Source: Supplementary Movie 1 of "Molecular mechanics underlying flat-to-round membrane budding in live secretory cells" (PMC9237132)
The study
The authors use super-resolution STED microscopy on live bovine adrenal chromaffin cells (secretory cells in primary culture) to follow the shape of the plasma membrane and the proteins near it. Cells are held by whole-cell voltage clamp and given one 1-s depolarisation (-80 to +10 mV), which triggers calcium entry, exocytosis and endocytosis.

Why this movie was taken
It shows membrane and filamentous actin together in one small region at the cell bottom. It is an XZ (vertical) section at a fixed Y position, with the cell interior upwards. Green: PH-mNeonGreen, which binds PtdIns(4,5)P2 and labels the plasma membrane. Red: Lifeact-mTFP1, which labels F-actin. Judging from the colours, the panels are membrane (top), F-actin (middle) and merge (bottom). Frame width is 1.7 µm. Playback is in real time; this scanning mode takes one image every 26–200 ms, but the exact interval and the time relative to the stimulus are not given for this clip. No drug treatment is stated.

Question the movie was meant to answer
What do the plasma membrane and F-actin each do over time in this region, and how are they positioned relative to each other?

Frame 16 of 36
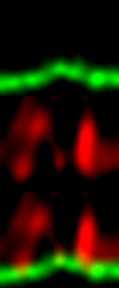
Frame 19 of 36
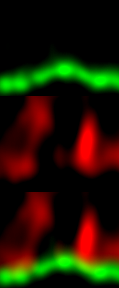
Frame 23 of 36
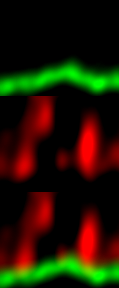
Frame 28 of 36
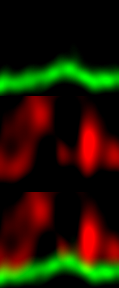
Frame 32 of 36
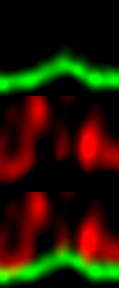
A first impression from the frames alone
The tip actin switches partners from oblique and sideways links to an axial one, and net deepening accompanies the axial link. Seen: the spot links obliquely to the left bundle around frames 14-16 and sideways to the right bundle from about frame 16 through the middle of the clip. It leans left again in frames 28-30, then becomes a near-vertical strand from about frame 32. During the sideways-linked period the fold holds or partly relaxes; during the axial period it deepens. Inference: the direction of the actin link, more than the amount of actin, may decide whether the membrane is drawn inward. This could explain why spot brightness does not track fold height. Earlier notes described each link but did not propose link direction as the controlling variable.

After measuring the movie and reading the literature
Tip actin lengthens with fold; deep strand trails
In the one clip that can be checked, actin at the tip of a membrane fold lengthens as the fold deepens and its link to the deeper cell shows up about half a second later, so a switch of link direction is not shown to control the membrane's movement.

What could not be tested comes first. Only one movie shows actin, so every statement here rests on 1 of 1 events. No neighbouring plane, no frame series of the paper's other Lifeact events and no manipulation of link direction was available; cause is untested.

The clip follows a patch of chromaffin membrane folding inward, with a small actin spot at its tip between two large bundles. The first reader saw the spot link left, then right, then to the deep cortex, and proposed that only the last draws the membrane in.

The sequence is roughly there. A very dim left link appears around frames 13-17 and again from 28, a right bridge from 16, an upright strand from about 31. It is not a clean switch: the right bridge is still strong in 27-30, and the left links sit near the clipped black floor.

The fold rises, holds, then rises again: about 93 to 164 nm in frames 1-12, a hold or slight sag in 17-26, then to about 244 nm. The hold and second rise survive eight measurement variants.

Three results go against direction as the control. The fastest deepening occurs with the sideways bridge still present. The first rise needs no visible upright link. No link strength predicts height change one to four frames later, a weak test with 36 frames.

Other results favour a milder version, and corrected my first reading. During the fast rise the tip filament leans only 12-16 degrees and lengthens from 143 to 371 nm, and actin just above the tip rises with the fold with no detectable lag. The hold also coincides with the strongest sideways bridge. An upward filament therefore does accompany deepening; its direction, length and amount cannot be separated. Only the deeper part trails, by 2.8 frames (1.6-3.6), about half a second if the Fig. 1f axis applies.

The paper already shows this event, with oblique and near-vertical filament, states that the filament attaches to the tip and rises in parallel, and says force varied in time. Its model pulls only vertically. Fig. 1g,h show growth with oblique or side-hugging actin, although 1g also has a near-vertical strand. I could not reproduce its region-2 actin trace from the clipped movie.

The trailing deep strand may be growth from the tip, entry into the imaged plane, or a load-bearing filament too dim to see earlier. Thin strands blink in the dynamin channel of Movie 2 too, so visible links are not proof of mechanical ones. The finding is largely the paper's own result with a causal claim that these pixels do not support.

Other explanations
1. Link direction controls deepening. FOR: hold in 17-26 with the strongest right bridge; filament near upright in 28-36. AGAINST: right bridge persists during the fastest rise; early rise without axial link; no predictive correlation; 2 of 2 further still series in Fig. 1g,h show growth with oblique or side-hugging actin, though 1g also has a near-vertical strand at the arrow. Strong form about 0.1; a weak form (upward filaments pull, sideways ones do not) is not excluded.
2. Filaments entering or leaving the single imaged plane. FOR: one fixed Y section; the paper says spikes may leave the plane; in Movie 2, 1 of 1 dynamin movies, thin vertical strands blink for 1-5 frames, so transient strands in this display do not prove actin links. AGAINST: the tip spot persists and axial signal rises steadily over six frames. About 0.4 for the link changes; overlaps with the best explanation.
3. Blur, deconvolution or clipping. FOR: Huygens deconvolution, 150-200 nm Z and 60 nm XY resolution; the gap to the right bundle narrows from 257 to about 200 nm when the bridge is brightest (rho -0.57). AGAINST: bridge exceeds estimated overlap, using flanks from higher rows. About 0.3 for left and right links, 0.1 for the axial strand.
4. The deep strand pulls before it is bright enough to see. Not excluded; about 0.25.

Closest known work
Nearest: PMC9237132 (source, opened): same event; tip-attached filament, parallel rise, varying force. Left as new: only the frame-level delay of the deep part in one event.
PMC9217951 (opened): one-sided branched actin at clathrin sites, proposed to pull asymmetrically, with directional lateral motion. Same: geometry of force matters. Differs: clathrin, no switching, sideways actin proposed to help.
PMC9576739 (opened): edge-pushing actin, argues against apical pulling at mammalian clathrin pits; fixed EM.
PMC5013665 (opened): chromaffin STED with Lifeact; actin supplies tension for vesicle merging; no link angle in the passages read.
PMC9444071 (opened): review restating the source result.
PMC7041948 (abstract only): modelled radial actin array at endocytic pits.

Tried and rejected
Direction as controlling variable: not supported by timing of the deep link or lagged correlation. 'All tip actin follows the membrane' (my earlier reading): rejected, near-tip actin has no detectable lag. Flank overlap as sole source of the right link: insufficient on an approximate null. Repeated or spliced frames: none. Bleaching: mean red 53.7, 44.7, 54.6 at frames 1, 15, 36, no steady loss. Spot brightness as predictor: none (rho 0.05, p 0.77). Correlations with height itself are positive for left (0.69), right (0.50) and corridor (0.73), so level does not single out the axial link. Left link follows preceding height change (rho 0.53, nominal p 0.001, uncorrected for autocorrelation). Movie 7: height about 170 to 500 nm with frame noise, cannot test links.

